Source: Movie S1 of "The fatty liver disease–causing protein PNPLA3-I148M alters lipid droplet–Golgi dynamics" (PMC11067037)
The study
The authors use CRISPR to make paired human Hep3B hepatoma cell lines that express either wild-type PNPLA3 or the I148M variant, a genetic risk factor for fatty liver disease, from the native gene. They compare the two lines, with or without added oleic acid (a fatty acid).

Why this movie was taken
It is the wild-type, untreated (vehicle, no oleic acid) film of a set of four: wild-type and I148M, each untreated or given oleic acid. Live cells are imaged without any dye or fluorescent marker on a Nanolive 3D holotomographic microscope. Grey level reports refractive index; lipid droplets are identified by their high refractive index. Single panel, 3 × 3 grid scan, field about 275 × 275 µm. One image every 3 min for about 24 h; the printed clock runs from 0.00 to 23.95 h, with imaging starting about 1 h after the medium change. Scale bar 30 µm.

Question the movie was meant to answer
What is the lipid droplet content of wild-type cells without added fatty acid, and does it change over a day?

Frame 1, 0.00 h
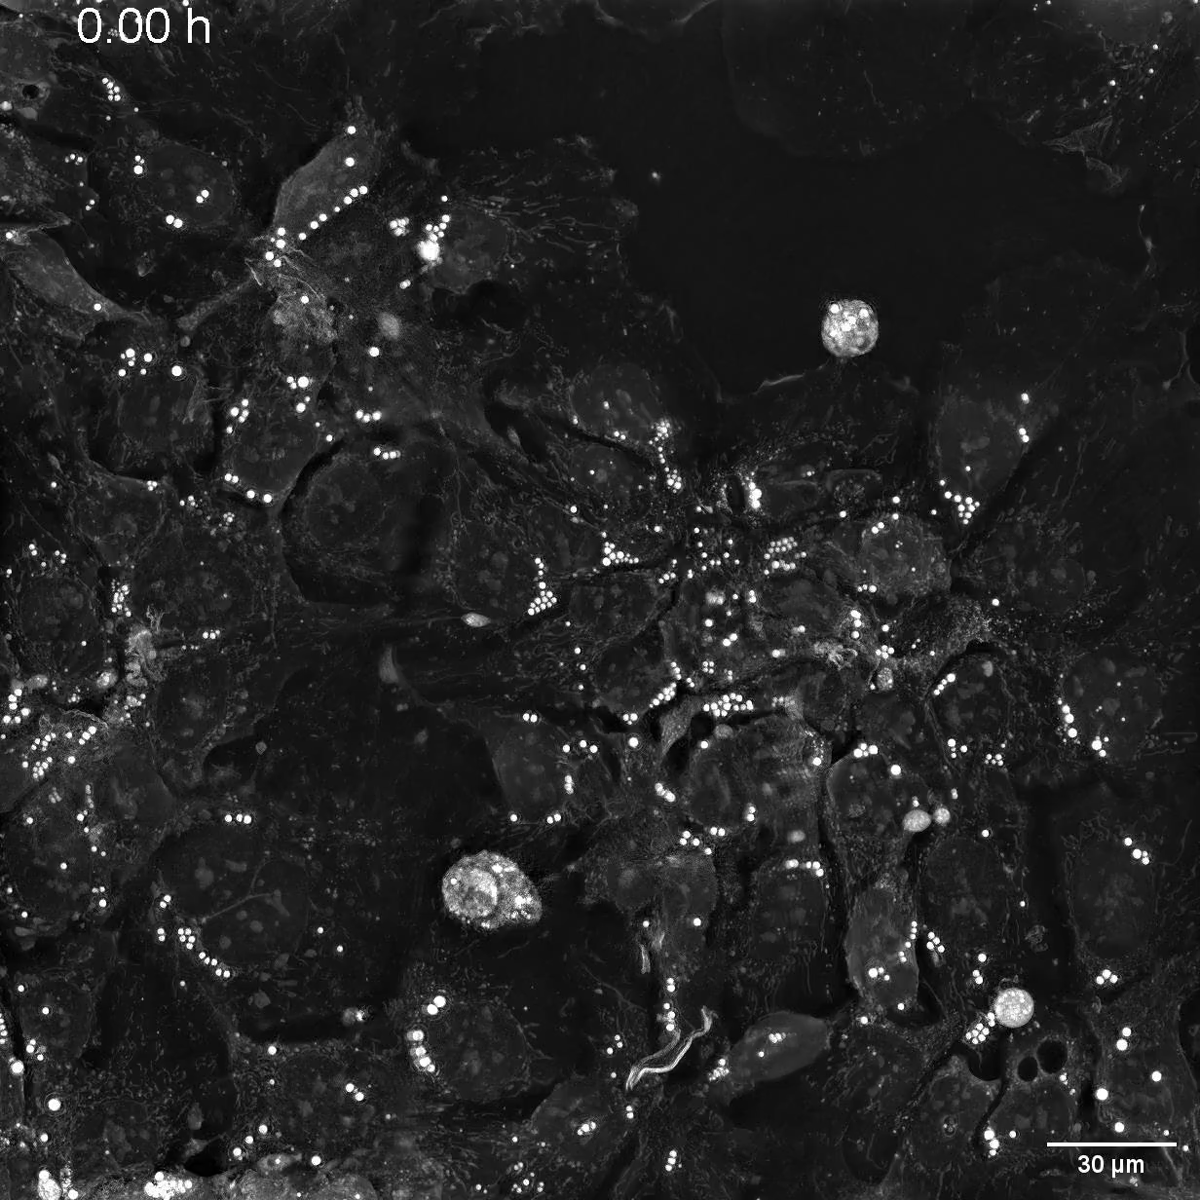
These Hep3B hepatoma cells store surplus fatty acid as triglyceride, which is made at the endoplasmic reticulum and packed into lipid droplets: a neutral-fat core under a phospholipid monolayer that carries proteins such as PNPLA3. Droplet content at any moment reflects a balance between synthesis, from imported or newly made fatty acids, and removal by lipases such as ATGL, lipophagy and secretion. In other work, I148M PNPLA3 builds up on droplets and is thought to hinder ATGL by sequestering its co-activator CGI-58 (PMC11849118). This film sets the baseline: normal PNPLA3 at its native level, with no added fatty acid.

The cells already hold a modest fat store, probably from serum lipid and their own lipogenesis. Most contain a few to a couple of dozen compact droplets, mostly 1 to 2 µm across and bright because triglyceride is highly refractile, in short chains and clusters beside the nucleus or along cell margins. Load varies widely between neighbours. The spread cells look healthy, with pale nuclei containing nucleoli and thread-like structures, probably mitochondria, in the thin cytoplasm. The patchy monolayer leaves bare substrate to grow into at upper right. The dark area left of centre, called the central gap here, is not bare: threads and specks run through it, so a very flat cell probably covers it. A few rounded, dense, granular cells are probably dying or poorly attached.

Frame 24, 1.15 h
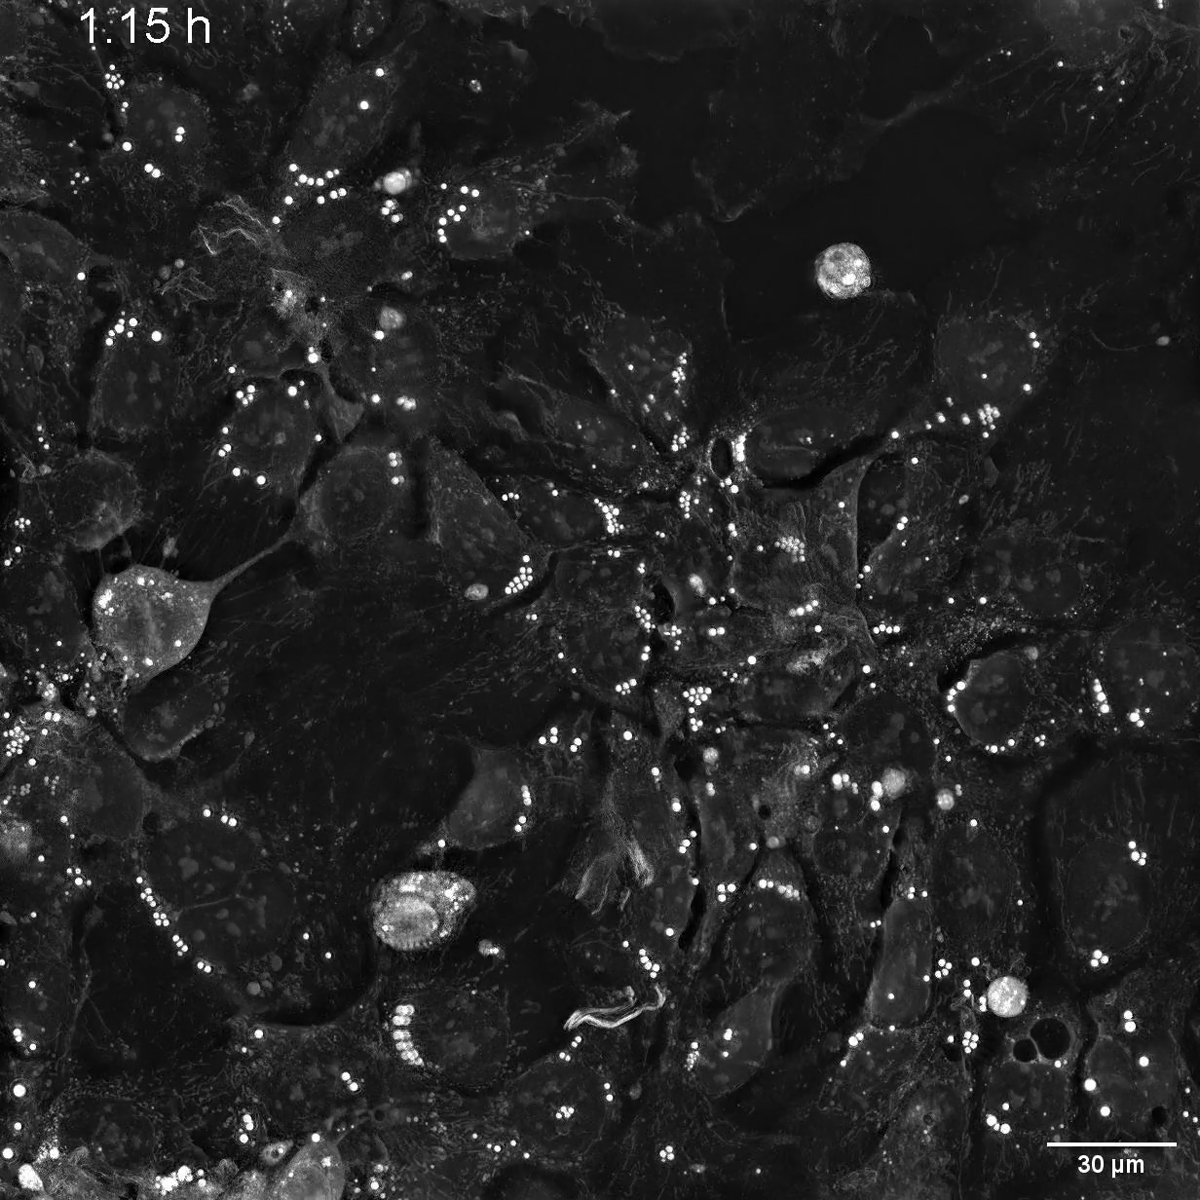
The cells' fat store is essentially steady over this first hour, while the cells themselves are busy moving. Individual droplet groups, such as the chain beside the large flat nucleus and the arc hugging a nucleus near the lower edge, persist at similar size and number. Droplets mostly travel with their cells, so no net synthesis or lipolysis is evident yet; slow turnover could still be balanced.

Near the monolayer's upper left, a narrow, dense cell spreads and thins, exposing its nucleus as its droplet chain loosens. In the centre, another cell raises a growing fan of folds, probably actin-driven membrane ruffles. Late in the interval, a cell on the left side of the central gap abruptly contracts into a thick pear shape tethered to a neighbour by a thin process. A faint band crosses its middle by 1.15 h and no nucleus is visible, so this is probably mitotic rounding with the chromosomes aligning, rather than rear retraction during migration.

The older dense, granular cells stay round without dividing, which favours dying or poorly attached cells over mitosis.

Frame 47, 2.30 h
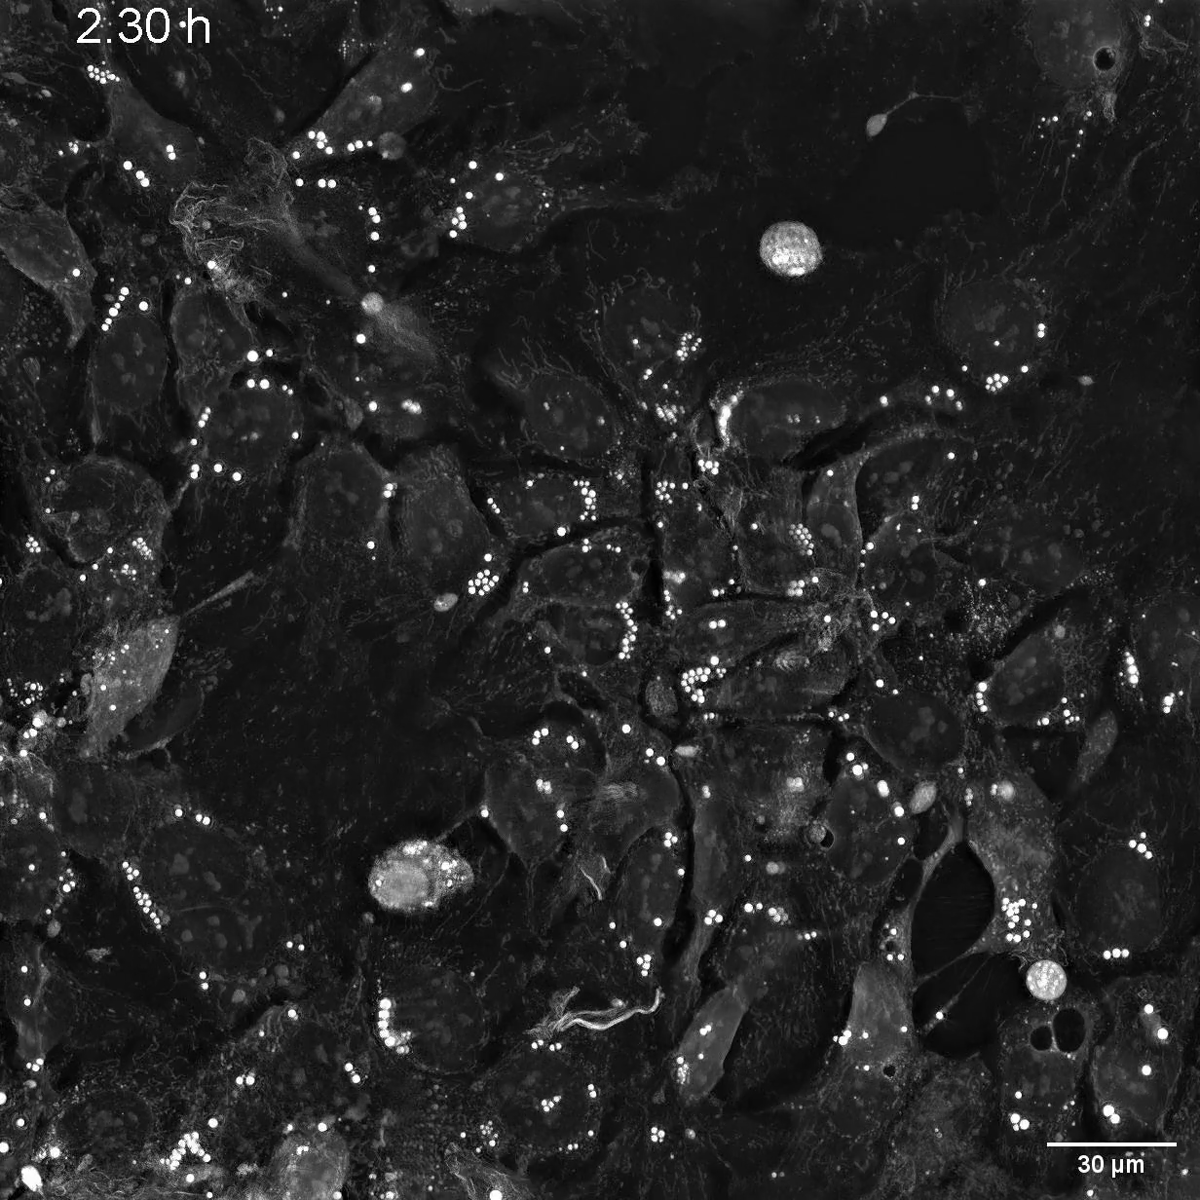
The contracted cell left of the central gap completes mitosis. It becomes nearly spherical by 1.35 h, with a faint band across its middle that is probably the aligned chromosomes, and by 1.55 h it has cleaved into two dense daughters. Both flatten over the next half hour or so, one along the thin process left behind by the mother, which probably guides re-spreading. Each daughter carries some bright droplets, so division shares out the existing store.

Elsewhere the monolayer is pulling and reshaping. At lower right, cells thicken and draw apart, opening gaps crossed by thin tethers, probably through actomyosin contraction, and one gathers its droplets into a tight group. The central fan of ruffles has largely subsided.

Droplet load shows no clear net change: the chain beside the large flat nucleus persists, slightly more compact, as does the stack near the lower edge. Clustering reflects cell shape here rather than fat gain.

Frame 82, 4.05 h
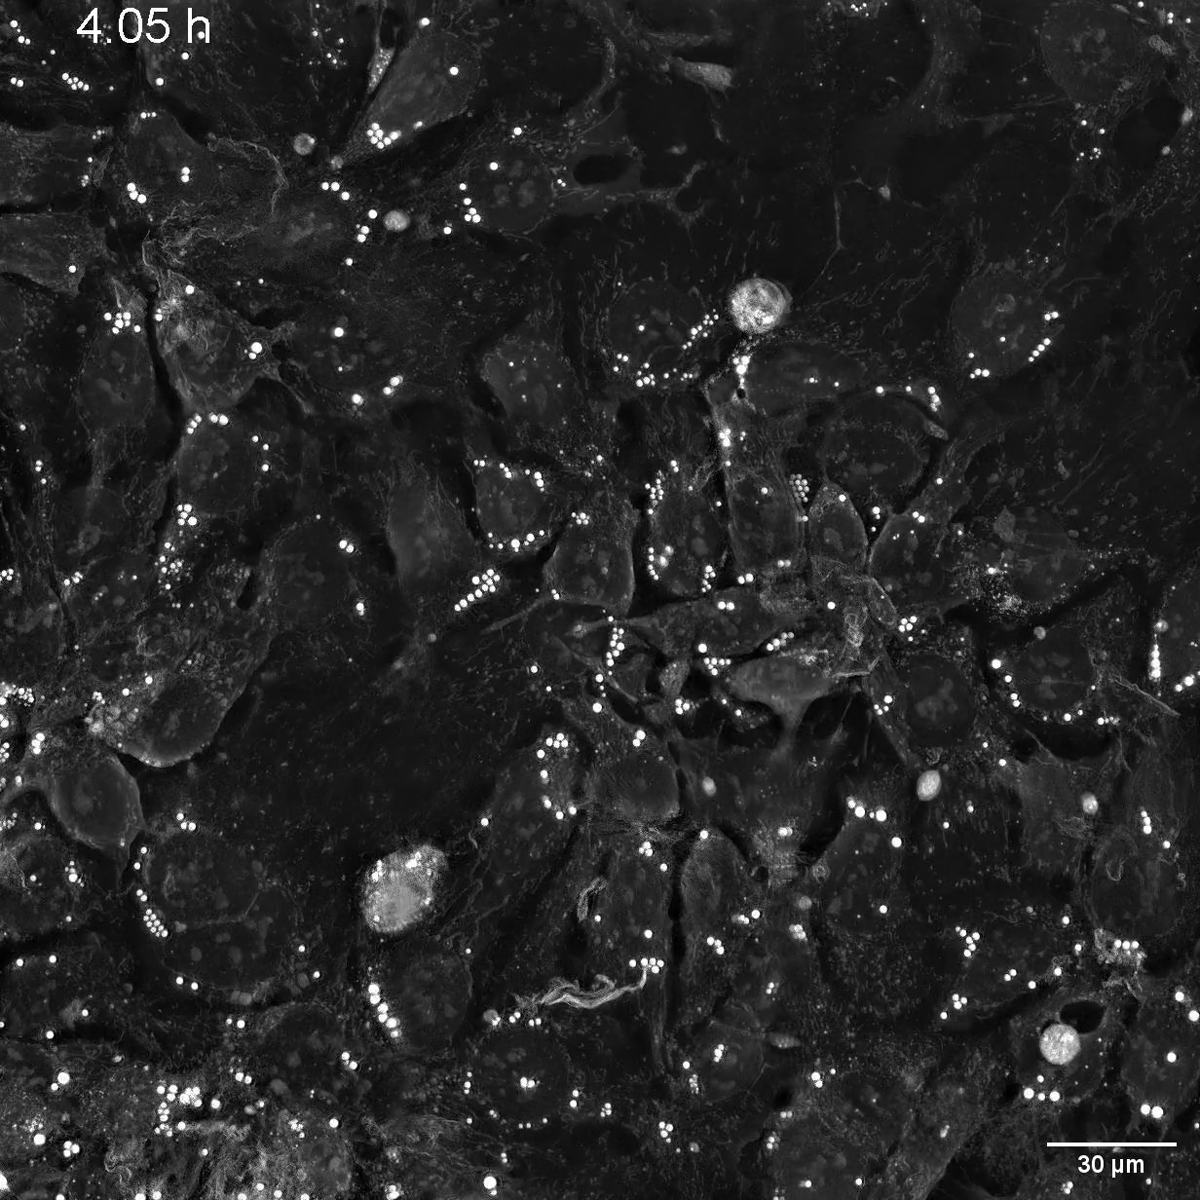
Two cells divide in this interval. At lower right, the cell that had gathered its droplets thickens into one compact body by 2.60 h, pinches at its middle by 2.70 h and is two dense bodies joined by a thin cytokinetic bridge by 2.80 h. Its earlier contraction was therefore mitotic retraction, not simply monolayer tension. Nearly all the large droplets go to the lower daughter, so division can create uneven fat loads between sisters without any difference in metabolism. Both re-flatten by 3.20 h, and surrounding cells spread thin lamellae across the gap that had opened.

At the lower-left margin, a flat cell shows a radial rosette in place of a nucleus at about 3.05 h, probably prometaphase chromosomes. It rounds, shows a band at 3.50 h that splits into two sets by 3.60 h, and cleaves by 3.80 h. The daughter in full view holds only fine specks.

In the centre, one cell's droplets become arranged around its nucleus, while the chain beside the large flat nucleus persists. Fat is being repositioned and partitioned, with no clear net gain or loss. The uppermost dense round cell drifts without spreading, consistent with poor attachment.

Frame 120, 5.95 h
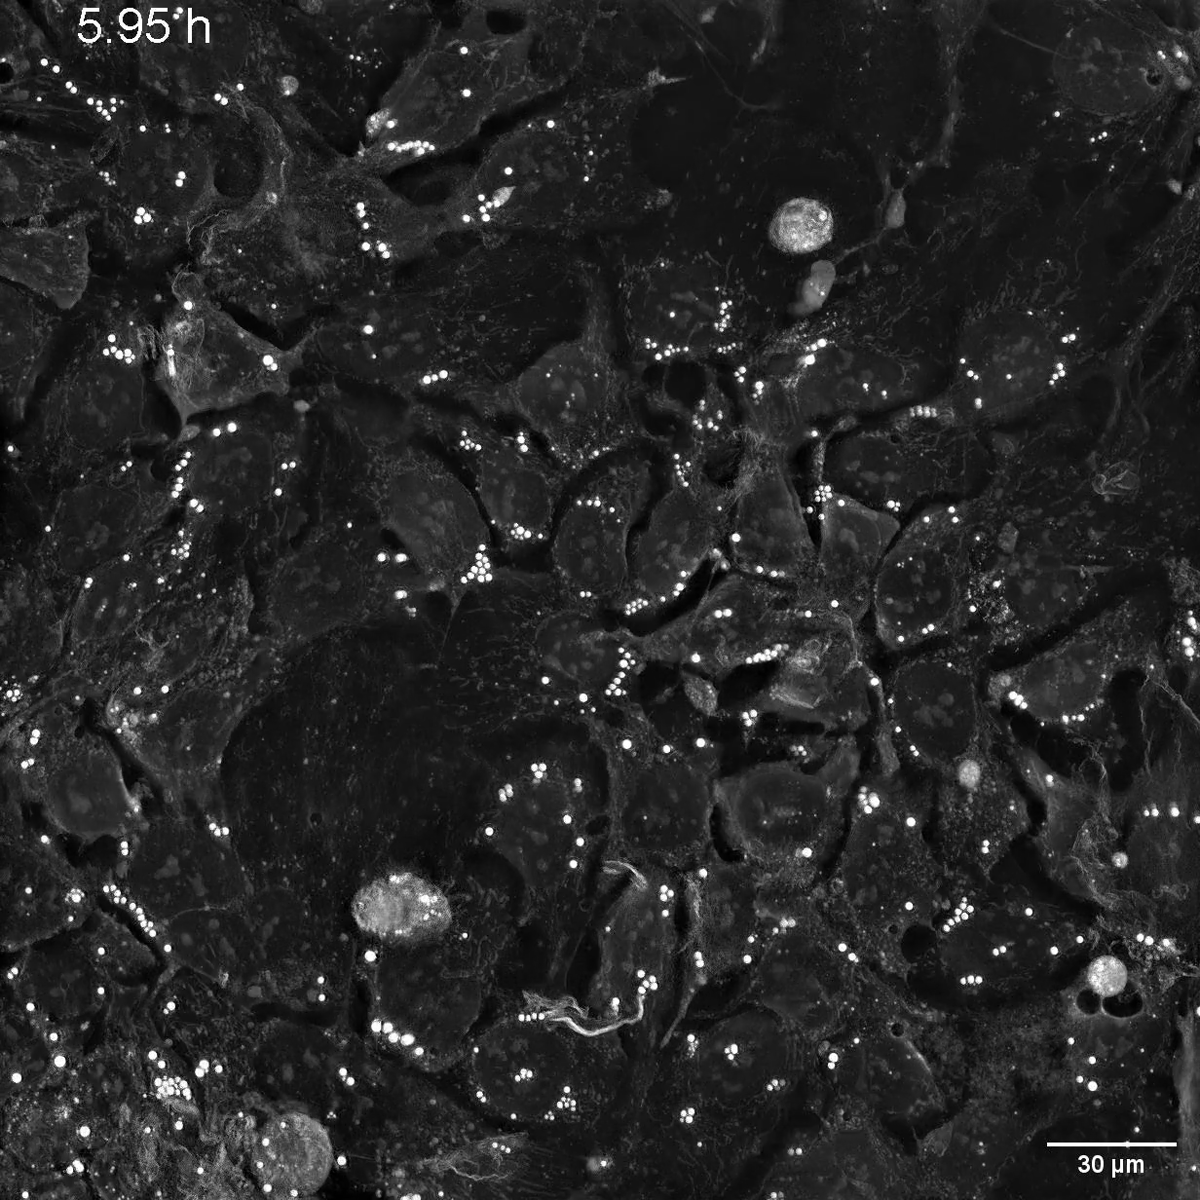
The cells keep reshuffling a largely constant fat store. In the central cell whose droplets had ringed the nucleus, the ring breaks into separate clusters, so that arrangement was temporary. A cell on the gap's lower-right margin does the opposite: as it broadens, its tight group of about ten droplets opens into an arc around the nucleus, with similar droplet size and number. Droplets are probably moved by the cytoskeleton and by changing cell shape, with no clear net synthesis or lipolysis.

Along the gap's upper edge, a cell withdraws a thick trailing process to a thin tail by 4.70 h while its droplet row bunches into a compact cluster. This looks like rear retraction, without rounding or cleavage. Further down, a cell throws up shifting curved folds, probably membrane ruffles, while the folded strand beside it persists.

At the lower-left margin, a dense cell rounds into an almost perfect sphere by about 5.2 h and stays so, uncleaved, to 5.95 h. Mitosis is the likeliest reading, with detachment or death still possible. The older round cells still fail to spread.

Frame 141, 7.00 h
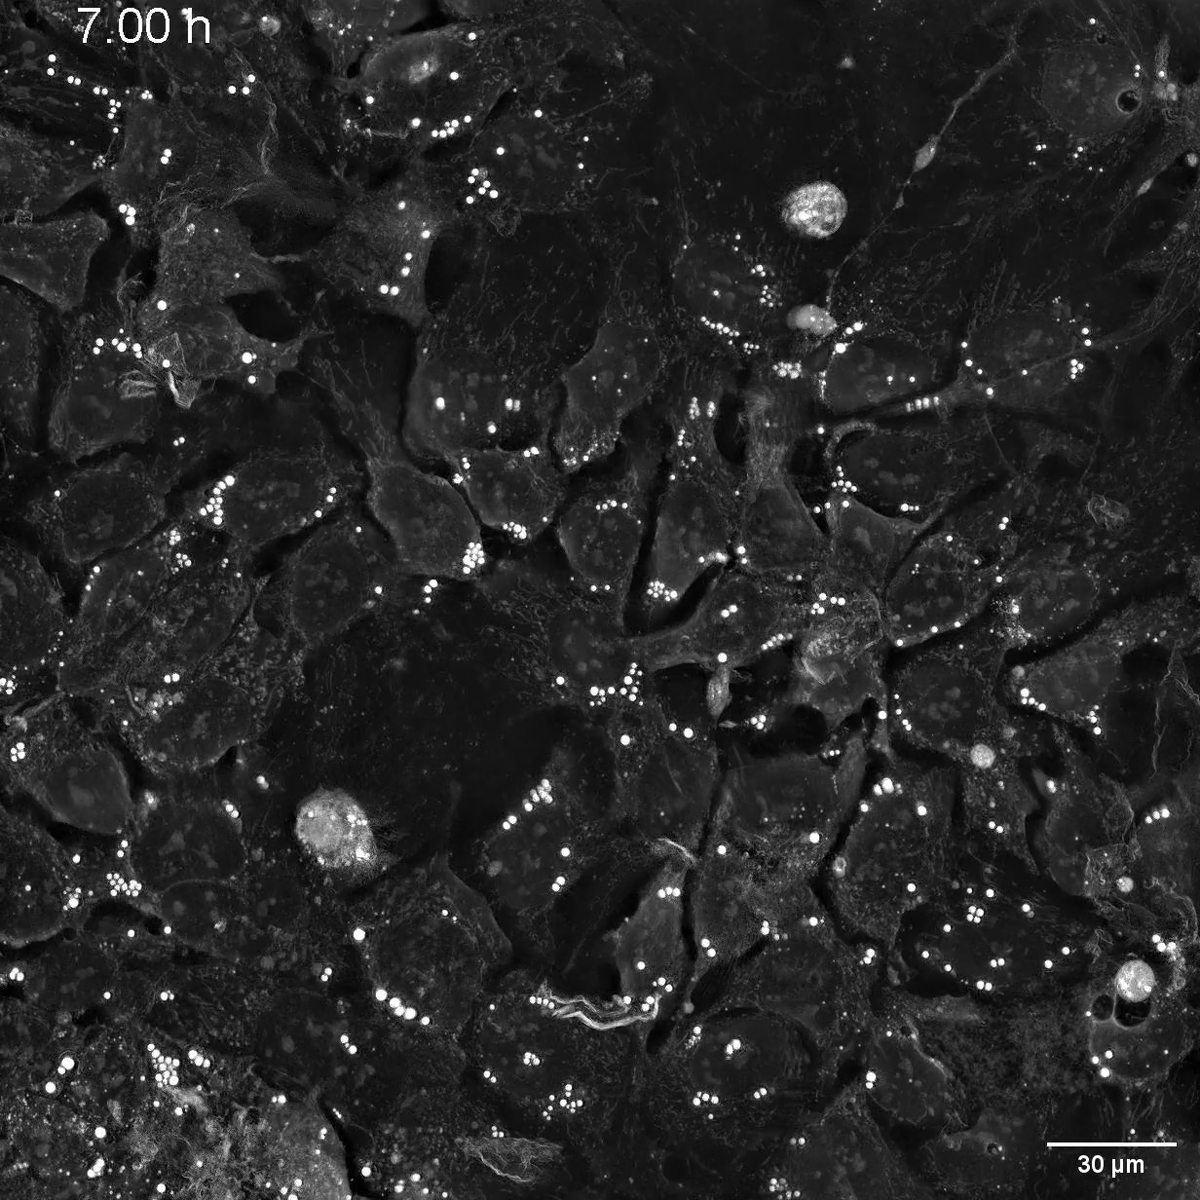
A flat cell at upper left divides while staying attached and only partly rounded. Its nucleus is no longer outlined by about 6.35 h, it thickens into one bar-shaped body by 6.70 h, pinches into a dumbbell at 6.80 h, and its daughters are joined only by a fine bridge by 6.85 h, flattening by 7.00 h. About six large droplets, already gathered at the mother's right end, all pass to the right-hand daughter, while the left one keeps almost none. Where droplets sit at cleavage thus sets each sister's fat load.

At the lower-left margin, the sphere loses its round outline after 6.2 h, becomes notched at its lower end by about 6.35 to 6.55 h and flattens, as expected of mitotic exit; the probable second daughter is cut off by the field edge.

Beside the large flat nucleus, a cell's arch of droplets straightens into two rows, while the cell below spreads a thin lamella yet keeps its cluster of large droplets. At lower right, another cluster disperses around the cell body. None suggests net synthesis or lipolysis.

The round dense cell over the central gap shifts about 25 µm without spreading, so it is probably loosely attached.

